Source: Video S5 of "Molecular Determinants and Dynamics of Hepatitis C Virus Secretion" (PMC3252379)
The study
The authors combine an RNAi analysis of host genes with live imaging of hepatitis C virus (HCV) core protein in Huh-7.5 human hepatoma cells, to study how the virus leaves the cell.

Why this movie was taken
To view core and microtubules together in a living cell. Cells were electroporated with RNA of an infectious HCV carrying a tetracysteine tag in core (TC-core). At 72 h after electroporation, core was stained with the biarsenical dye ReAsH (red) and microtubules with 200 nM TubulinTracker Green (green). The caption names no drug, and this appears to be the movie without nocodazole; a separate movie shows nocodazole treatment. Single panel, a small cropped field (82 by 118 pixels), spinning disk confocal, 100x objective, 37°C. Red and green exposures (200 ms each) were taken in alternation every 2 s; 50 frames, playback stated as 10x real speed. No clock or scale bar is printed, and the exact real duration and pixel size are not given.

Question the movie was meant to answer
How do the red core puncta behave over time, and how do their positions relate to the green tubulin signal?

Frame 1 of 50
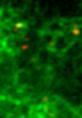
This Huh-7.5 hepatoma cell has been making infectious hepatitis C virus for about three days, and the field covers a small patch of it. Core is the viral capsid protein. Other work shows that it is made at the ER, gathers on lipid droplets, and is packaged with viral RNA into particles that bud into the ER and leave through the secretory pathway. Microtubules are the likely tracks, since kinesin and dynein pull vesicles and droplets along them in runs of roughly a micrometre per second. The experiment asks whether TC-core puncta make such runs and whether they follow tubulin.

At the start, core sits in a few compact puncta of unequal brightness. One coincides with a strong tubulin spot and has a fainter core patch beside it, another overlaps weaker tubulin at the opposite side of the field, and a third lies in a tubulin-poor area. Fainter mixed spots border the dense tubulin region. Tubulin forms short strands and a mesh around unlabelled gaps, which are probably organelles or droplets, though few single microtubules can be traced. Overlap here therefore suggests proximity, not attachment, and core's lone punctum could still touch an unresolved filament. Whether any punctum is a virion-carrying vesicle or core on a droplet cannot be told yet.

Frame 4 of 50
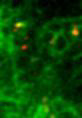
Core shows no motor-driven run in this interval. The main puncta hold their positions to within about their own width for roughly 6 s, if each frame is one 2 s cycle. A motor running continuously at about a micrometre per second would probably have carried them well clear, so these puncta are paused, tethered or not engaged with motors. Core on a lipid droplet or at the ER would behave this way, but so would a vesicle waiting between runs.

The tubulin network is less steady. Its dense patch near the lone core punctum redistributes into a longer band, and a rim becomes clearer around an unlabelled gap, with a weak core spot on its edge. Microtubules growing, shrinking or sliding sideways could do this, as could slight focus drift. The lone punctum does not follow the nearby tubulin, which argues against firm attachment to that band. The punctum paired with the strong tubulin spot stays with it, but shared immobility does not prove binding.

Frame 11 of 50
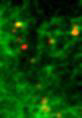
Core shows its first small movements, though only in weaker puncta. The faint core spot beside the lone punctum creeps less than its own width over about 10 s, then turns and shifts about one width toward the tubulin-dense region in the last 4 s. The change of pace and direction fits a brief motor pull better than steady drift with the ER, though a droplet or membrane being pushed could look the same. Near the dense tubulin at the field's edge, another mixed core spot moves by about one width within one frame, then largely stays put. That move-and-stop also fits a short motor pull, but one step cannot exclude a change of focus.

The bright puncta remain parked, so their pause is now about 20 s long. They and the weaker puncta have all brightened since the start, by roughly 40% to more than twofold, while tubulin has faded slightly. Because parked and moving puncta brighten alike, a focus or dye effect explains it better than new core arriving at any one site. Meanwhile the tubulin band next to the lone punctum shortens and curves around an unlabelled gap, and the rim beside the core spot on the other gap loses continuity. Both the lone punctum and this rim punctum keep their places, which strengthens the case that something other than this visible mesh holds them, perhaps the ER or a droplet.

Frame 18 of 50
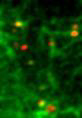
Core now makes its clearest movements so far. From the field's edge, a mixed core-tubulin spot drifts inward, then covers about three spot widths within roughly 6 s and reaches the lower of the clustered puncta beside the densest tubulin. It then can no longer be separated from this neighbour, and one broader, core-richer punctum remains next to the upper member of the cluster. A short motor pull along a microtubule is the likeliest cause, but no filament is resolved along the path. The two may have fused, docked or simply come too close to resolve.

Beside the lone punctum, a faint core spot jumps nearly two widths along the margin of dense tubulin, continues, then steps partway back and settles. If it is one spot throughout, this reversal suggests opposing kinesin and dynein pulls.

Late in the interval, the punctum on the rim of the mid-field gap, parked since the start, begins to slide along tubulin by about half its width. At the opposite side, two touching puncta separate slightly beside a straighter tubulin strand, so they were distinct bodies. The lone punctum and the tubulin-paired punctum stay parked, so mobility differs among core structures.

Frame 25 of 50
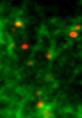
One core punctum, in the middle of the field, now makes the longest sustained directional movement so far. It is the punctum that sat on the gap rim at the start. It travels about two to three of its widths over roughly 14 s, in uneven steps without visible reversal, beside a patchy vertical tubulin trail. Its largest step, nearly one width within 2 s, comes late in the run; then it slows, still bordered by tubulin. Motor pulling with pauses along a microtubule fits, but movement with the ER or a shifting microtubule fits too, because the pace averages well below typical continuous kinesin or dynein runs.

The faint core spot near the lone punctum moves onto the neighbouring tubulin band, probably joining it, while the lone punctum remains parked after about 48 s.

At the clustered site, the broader core punctum slides into dense tubulin and dims over a few seconds, while the upper punctum stays put. These two therefore did not merge; the dimmed body may have left focus. The pair at the opposite side separates to about one and a half times its starting distance as the straight tubulin strand beside it fades. The strand could have helped hold them together, or both changes could follow a small shift in focus or in the surrounding membrane.

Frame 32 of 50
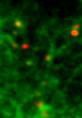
Core transport has largely lapsed back into pausing. The mid-field punctum that had travelled furthest now creeps less than its own width in about 14 s, yet it stays against the same tubulin strand. That run therefore ended without obvious separation from the likely track, as expected if motors stall or disengage while the cargo stays tethered, though proximity alone cannot prove attachment.

At the opposite side, the brighter core punctum shifts back toward its partner over a few seconds, almost touches it, then holds. Their earlier separation was therefore partly reversible; tethering or shared movement of a membrane or droplet could explain this as well as weak motor pulls.

Beside the lone punctum, which is still parked after about 62 s, tubulin bends into an arch. The faint core spot sits at the foot of this arch and shifts toward the lone punctum late in the interval, with the descending limb still reaching it. Spot and tubulin may therefore move as one unit here, unlike the lone punctum. At the clustered site, weak core signal persists within dense tubulin, so the dimmed body probably has not left, and the upper punctum begins to dim in the last frame.

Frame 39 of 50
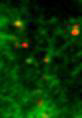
Core remains mostly in its paused state, and no punctum makes a fast run. The mid-field punctum creeps about half its width further along its tubulin strand, in the same direction as its earlier run, while the strand still ends on or passes beside it. This slow advance supports lasting contact or confinement, but fits weak, intermittent motor pulls no better than a strand and cargo carried together by the ER.

Two faint core spots beside the lone punctum, which is still parked after about 76 s, relate to tubulin differently. The arch whose limb reached the first spot straightens into a band within about 2 s, yet that spot stays and edges closer to the lone punctum, so it has uncoupled from the visible arch. A second spot, the faint patch that began beside the tubulin-paired punctum, now lies apart from it at the tip of this band for about 10 s. It then starts toward the first spot, near the band's end. That fits cargo held at and then moving along a microtubule, though passive travel on a shared membrane is possible.

At the clustered site, the upper punctum stays put while its core signal fluctuates and falls to its lowest at the end, and the neighbouring tubulin thins and partly recovers. Weaker core deeper in the patch shifts by roughly a punctum width, perhaps carried with the rearranging tubulin. The opposite pair closes until it overlaps, then is resolved as two again.

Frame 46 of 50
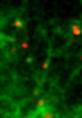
The mid-field core punctum resumes its run after a long pause. It barely moves for about 8 s, then slips roughly one punctum width in about 4 s and slows again, heading the same way as before. The tubulin strand still reaches it through a narrow, slightly bent end. Repeated starts in one direction along the same strand strengthen the case for intermittent motor pulling on a microtubule. Still, a strand lengthening or sliding with its cargo, perhaps through the ER, would look similar.

Beside the lone punctum, still parked after about 90 s, the second faint core spot reaches the first within about 4 s, where the tubulin band bends down toward them again, and the two form a short streak. The streak lasts a few seconds; then its brighter end appears about one width further off within one frame, leaving only weak signal behind. Which of the two bodies moved cannot be told, but the meeting along bent tubulin and the quick step fit short transport along a microtubule, and show that the first spot is not rigidly fixed to the lone punctum.

The opposite pair closes into one elongated body, with two lobes barely resolved; given their earlier separations, fusion is not established. At the clustered site, the upper punctum brightens again in place, though unsteadily, so its dimming was probably a focus change, not loss of core.

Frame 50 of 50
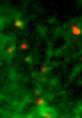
The mid-field core punctum ends the movie with another start. It holds for about 6 s, then steps most of its own width in the last 2 s, in the same direction as before. The tubulin strand reaches it until the step, then fades next to it, leaving only a short tubulin spur at its side. Hold-then-step fits intermittent motor pulling better than steady ER drift, but the lost contact means the strand may have shifted or left focus too.

Beside the lone punctum, the two faint core signals become a single spot that moves a little further away, settles at the tubulin margin and brightens about twofold. The two bodies may have come to overlap, or one may have moved into focus. The lone punctum shifts only slightly after about 98 s, so their movements remain largely independent. The opposite pair stays closed, and the upper punctum of the cluster stays bright in place.

Overall, core here mostly pauses, with rare short moves often near tubulin. In other work, core on large droplets hardly moved, while droplet-free core puncta travelled on microtubules and slowed in nocodazole (PMC3197604). The moving puncta here resemble that second class, but no droplet marker is present; neither virion identity nor secretion is shown.

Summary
About 72 h after this Huh-7.5 cell received HCV RNA, TC-core sits in a few compact puncta that mostly pause and only occasionally move. In other work, core on large lipid droplets hardly moves, while small droplet-free core puncta travel on microtubules (PMC3197604), so these puncta could be droplets, assembly sites or vesicles. Assuming 2 s per frame, the bright puncta stay parked for the first 20 s. Between about 24 and 30 s a mixed core-tubulin spot crosses about three widths and joins the clustered puncta. From about 34 to 48 s the mid-field punctum, first seen on the rim of a gap, travels two to three widths beside a tubulin trail, creeps until about 76 s, then steps in the same direction again by 90 and 98 s. The lone punctum stays within about half its width throughout, while nearby tubulin bends and straightens and two faint core spots meet beside it at about 80 s. The opposite pair separates by 48 s and closes again by 90 s. Probably, core bodies alternate between tethering and brief motor pulls.

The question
The movie answers this partly. Core puncta differ in behaviour: some stay parked (lone and tubulin-paired puncta, frames 1–50), some jiggle or reverse (faint neighbour, frames 11–18), and one advances intermittently in one direction (mid-field, frames 18–25 and 39–50). Several puncta overlap or border tubulin. The mid-field punctum moves beside a tubulin strand, and a second faint spot pauses at a tubulin band's tip before moving where it bends (frames 33–41), which supports microtubule-assisted transport. However, the lone punctum lies in a tubulin-poor area and ignores nearby rearrangement, and tubulin fades beside the mid-field punctum in its last step. Mean tubulin signal also falls by about a third over the movie, so weak filaments become harder to see. Sparse sampling, a small field and unresolved filaments prevent proof of attachment. In the study's nocodazole movie, none of 85 tracked puncta moved more than about one and a half widths in 14 s, against 9 of 216 in an untreated movie and the mid-field punctum here. That points toward microtubule dependence, but so few runs, single movies and strong fading under nocodazole leave it unproven.

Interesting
The mid-field punctum restarts repeatedly in one direction (frames 18–50). This could mean one motor type dominates on that cargo. I am moderately sure of the pattern, but not of the cause. Faster single-channel imaging, kinesin or dynein inhibition, and a microtubule plus-end marker would test it.

Spot-like tubulin signal coincides with some core puncta but is almost absent from the lone punctum, which is about as rich in core as the tubulin-paired one. Much of the brightest tubulin also carries almost no core signal. Simple bleed-through between dyes therefore cannot explain the strong overlap. The taxane-based tubulin probe might collect in some droplets or vesicles, or short microtubules might cluster there; my confidence is low. The gain in core signal over frames 1–11 is shared by puncta across the field, so it says nothing specific about these sites. A lipid-droplet dye and fluorescent-protein tubulin would help.

The opposite pair separates and closes (frames 11–50), suggesting two core bodies linked by a flexible ER membrane or a shared droplet surface. The separation is fairly certain; the link is a guess, and the final closure may be mere crowding. Imaging core with ER and droplet markers at higher resolution would separate tethering from fusion.

